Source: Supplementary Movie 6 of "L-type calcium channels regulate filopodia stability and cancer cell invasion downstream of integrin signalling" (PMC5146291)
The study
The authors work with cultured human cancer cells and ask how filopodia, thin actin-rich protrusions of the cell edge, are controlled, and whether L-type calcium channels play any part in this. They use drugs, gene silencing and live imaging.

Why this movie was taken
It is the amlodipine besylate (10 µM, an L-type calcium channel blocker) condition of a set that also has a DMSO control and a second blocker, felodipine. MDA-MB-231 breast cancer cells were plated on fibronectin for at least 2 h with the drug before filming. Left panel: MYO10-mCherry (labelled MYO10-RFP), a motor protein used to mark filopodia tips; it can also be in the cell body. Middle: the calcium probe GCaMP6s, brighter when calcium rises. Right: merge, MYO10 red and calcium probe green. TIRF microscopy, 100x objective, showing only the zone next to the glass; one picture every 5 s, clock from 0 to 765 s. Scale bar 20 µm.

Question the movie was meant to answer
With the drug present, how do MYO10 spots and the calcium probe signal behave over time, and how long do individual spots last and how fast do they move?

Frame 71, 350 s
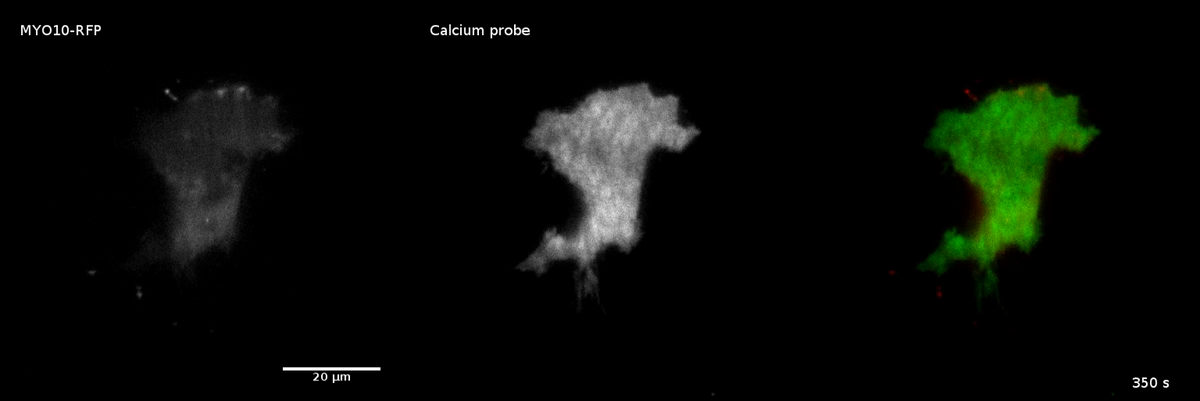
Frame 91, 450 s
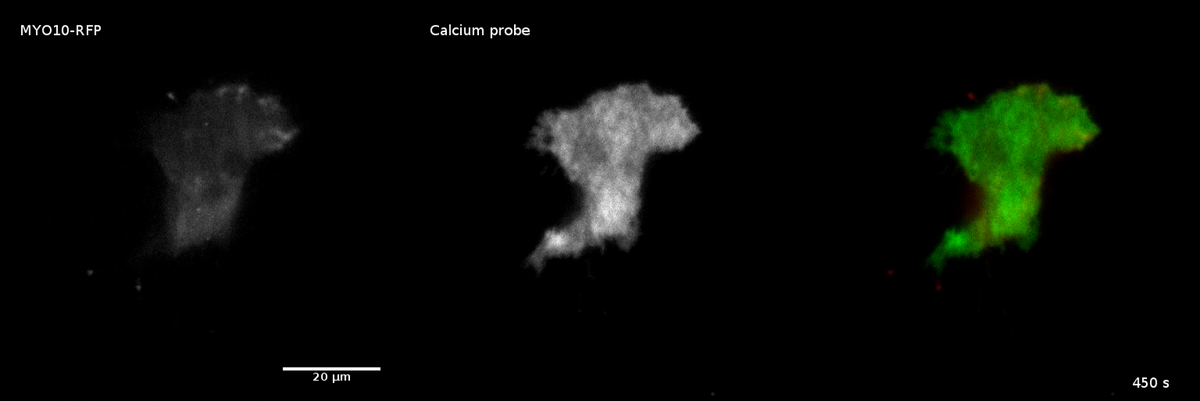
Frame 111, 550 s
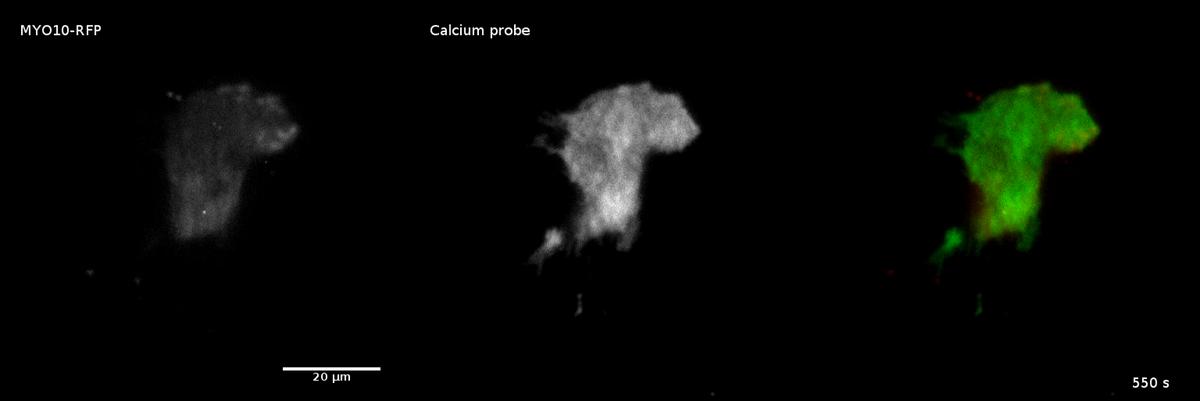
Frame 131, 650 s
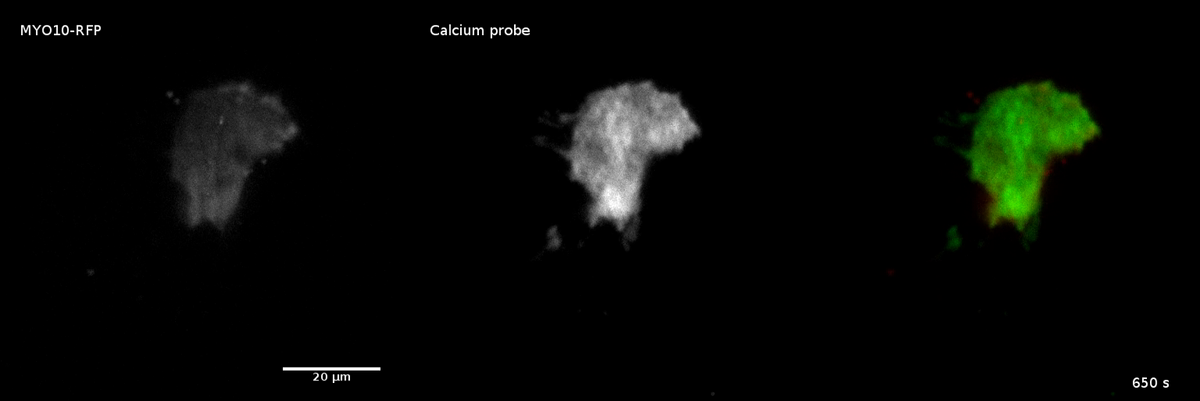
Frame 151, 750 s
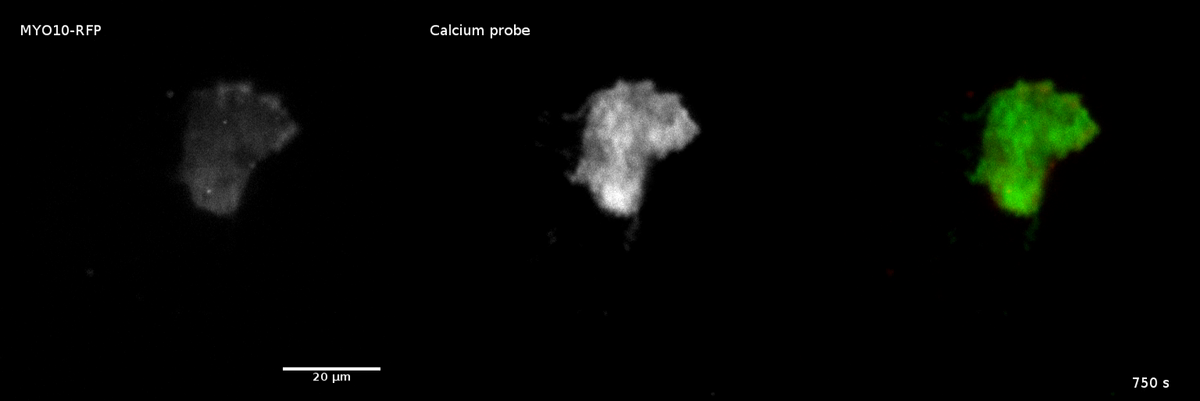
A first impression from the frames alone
One stranded retraction fibre flashes with GCaMP6s for a single picture, as a row of beads. Seen: at 550 s a faint thread several micrometres behind the cell becomes bright as two or three beads in a line. It is near-invisible at 545 s and again at 565 s (my notes put the end by 555 s). The main cell does not brighten and MYO10 shows no matching signal. Known: GCaMP6s reports calcium, and thin stretched membrane tubes can bead and tear. Inference: calcium enters a nearly isolated fibre through a tear or a mechanosensitive or other route that amlodipine does not block, and the probe then leaks out. A calcium event confined to a fibre shed behind the cell is not covered by the background. It happened once, so confidence is low.

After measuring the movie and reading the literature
A shed cell thread flashes with calcium once
In one cancer cell, one of two threads it had left stuck to the glass lit up with the calcium probe in a single picture while the cell and the other thread did not, most likely a brief local rise in calcium whose cause cannot be told from this movie.

The deciding tests cannot be run here: there is no membrane or volume marker, no calcium-free condition, no entry dye, and pictures are 5 s apart. What follows is one event in one fibre of one cell.

As this amlodipine-treated cell pulls its tail in, it leaves threads stuck to fibronectin. Of the two stranded distal fibres, one, about 5 µm long, lights up in the calcium channel in frame 111 (550 s) and in no neighbouring frame. The first reader's observation is right.

The flash is on the fibre itself. Its shape matches the faint fibre averaged over the preceding 26 frames at exactly zero shift (r = 0.85). Background-corrected values go 1.6, 33.8, 0.1 over frames 110-112, against a prior mean of 2.2, SD 0.75; the clipped black level makes the fold approximate. The other fibre, the proximal thread and the cell body do not rise, which makes a focus change or inflow from the cell unlikely. MYO10-mCherry is 0.60 at the flash against 0.53 before. It is visible mainly at the foot, so a height or volume change is disfavoured there and not excluded at the upper bead.

A brief local calcium rise is therefore the best reading (about 75%, inferred). Its route is open. Afterwards the fibre stays at about 0.4 of its former level while the neighbour rises, as a breach with probe loss would give. But the proximal thread, which never flashed, fell further (0.54 to 0.08), the fibre was already fading, its signal partly returned one frame after the flash, and its lower bead had a smaller rise near frames 96-100. A detached blob nearby also faded without flashing. I therefore do not treat the dimming as evidence that settles leakage: breach about 38%, channel entry about 37%. The cell core dipped 6% in the same frame, unexplained.

None of three other calcium movies shows a flashing shed fibre, but none has a comparable retracting tail, so this neither supports nor refutes. DMSO has one elongated single-frame spot without MYO10 change and some drifting debris. Nothing links the event to the drug.

In the parts of the paper I searched, its Fig. 4, Supplementary Fig. 6 and review file, calcium is treated at filopodia tips and not in fibres. The nearest paper opened reports Piezo1 flickers near adhesions in attached cells; reviews describe breaking fibres and leaking migrasomes. What is left as new is one such event in a fibre already shed. One relevant paper could not be opened.

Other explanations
(1) Breach against channel flicker (Piezo-type, store-operated, or residual L-type): 38% and 37%, see above; the earlier rise at f96-100 and published flickers near force-bearing adhesions (PMC6685976) favour the channel, the lasting dimming weakly favours breach. (2) Fibre briefly closer to the glass or fuller, about 10%. For: TIRF is height sensitive; no membrane marker. Against: focus lock in Methods, neighbour unchanged, MYO10 at the foot unchanged. The upper bead has no usable MYO10 signal, so there it is not excluded. (3) Cytoplasm pushed in from the cell, about 4%. Against: the proximal thread did not brighten. (4) Passing debris or vesicle, about 5%. For: single-frame debris-like spots occur in the DMSO movie (f66-70, f118). Against: zero-shift shape match, r = 0.85. (5) Camera, codec or splice event, about 2%: calcium and merge panels agree but come from one recording; the fibre-shaped signal argues against it. (6) Other, about 4%.

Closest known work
Nearest that I opened: PMC6685976 (passages), Piezo1 calcium flickers seen by TIRF, local and enriched near force-producing adhesions. Same: brief, local, adhesion-associated. Differs: attached cells. What is left as new: one such event confined to a fibre already left behind the cell, along about 5 µm. Also opened: PMC9023195 (passages) and PMC11473597 (passages): retraction fibres break, and migrasomes rupture or leak; the latter cites calcium with Synaptotagmin-1 as promoting migrasome formation (Han and Yu 2024, PMC11035859, tried, not in the open collection, a check, so a calcium signal in fibres may be reported there). PMC11081009 (opened): content release from migrasomes. Abstract only: PMC9950420 (local swellings of retraction fibres), PMC7817837 (calcium rise restricted to expanding blebs). Source paper PMC5146291: tips only. Searches cover open PMC titles and abstracts.

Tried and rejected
Debris: disfavoured by the zero-shift match. Focus or drift: disfavoured by registration and neighbour fibre. Whole-cell rise: the body did not rise; the 6% core dip at f111 is unexplained and may be chance. Post-flash dimming as proof of leakage: dropped, because the unflashed proximal thread dimmed more. The lower-left detached blob fades steeply about f128-136 without a visible flash, a negative for the idea that loss of signal comes with a flash, unless it simply left the glass. Other single-frame rises in this movie lie at the moving top and right edge and look like edge motion. DMSO top hits are mostly moving or merging MYO10 spots; f63 is a calcium rise at a MYO10-positive spot (calcium about 16 to 33, MYO10 flat about 60), another structure. Felodipine hits are blurred.

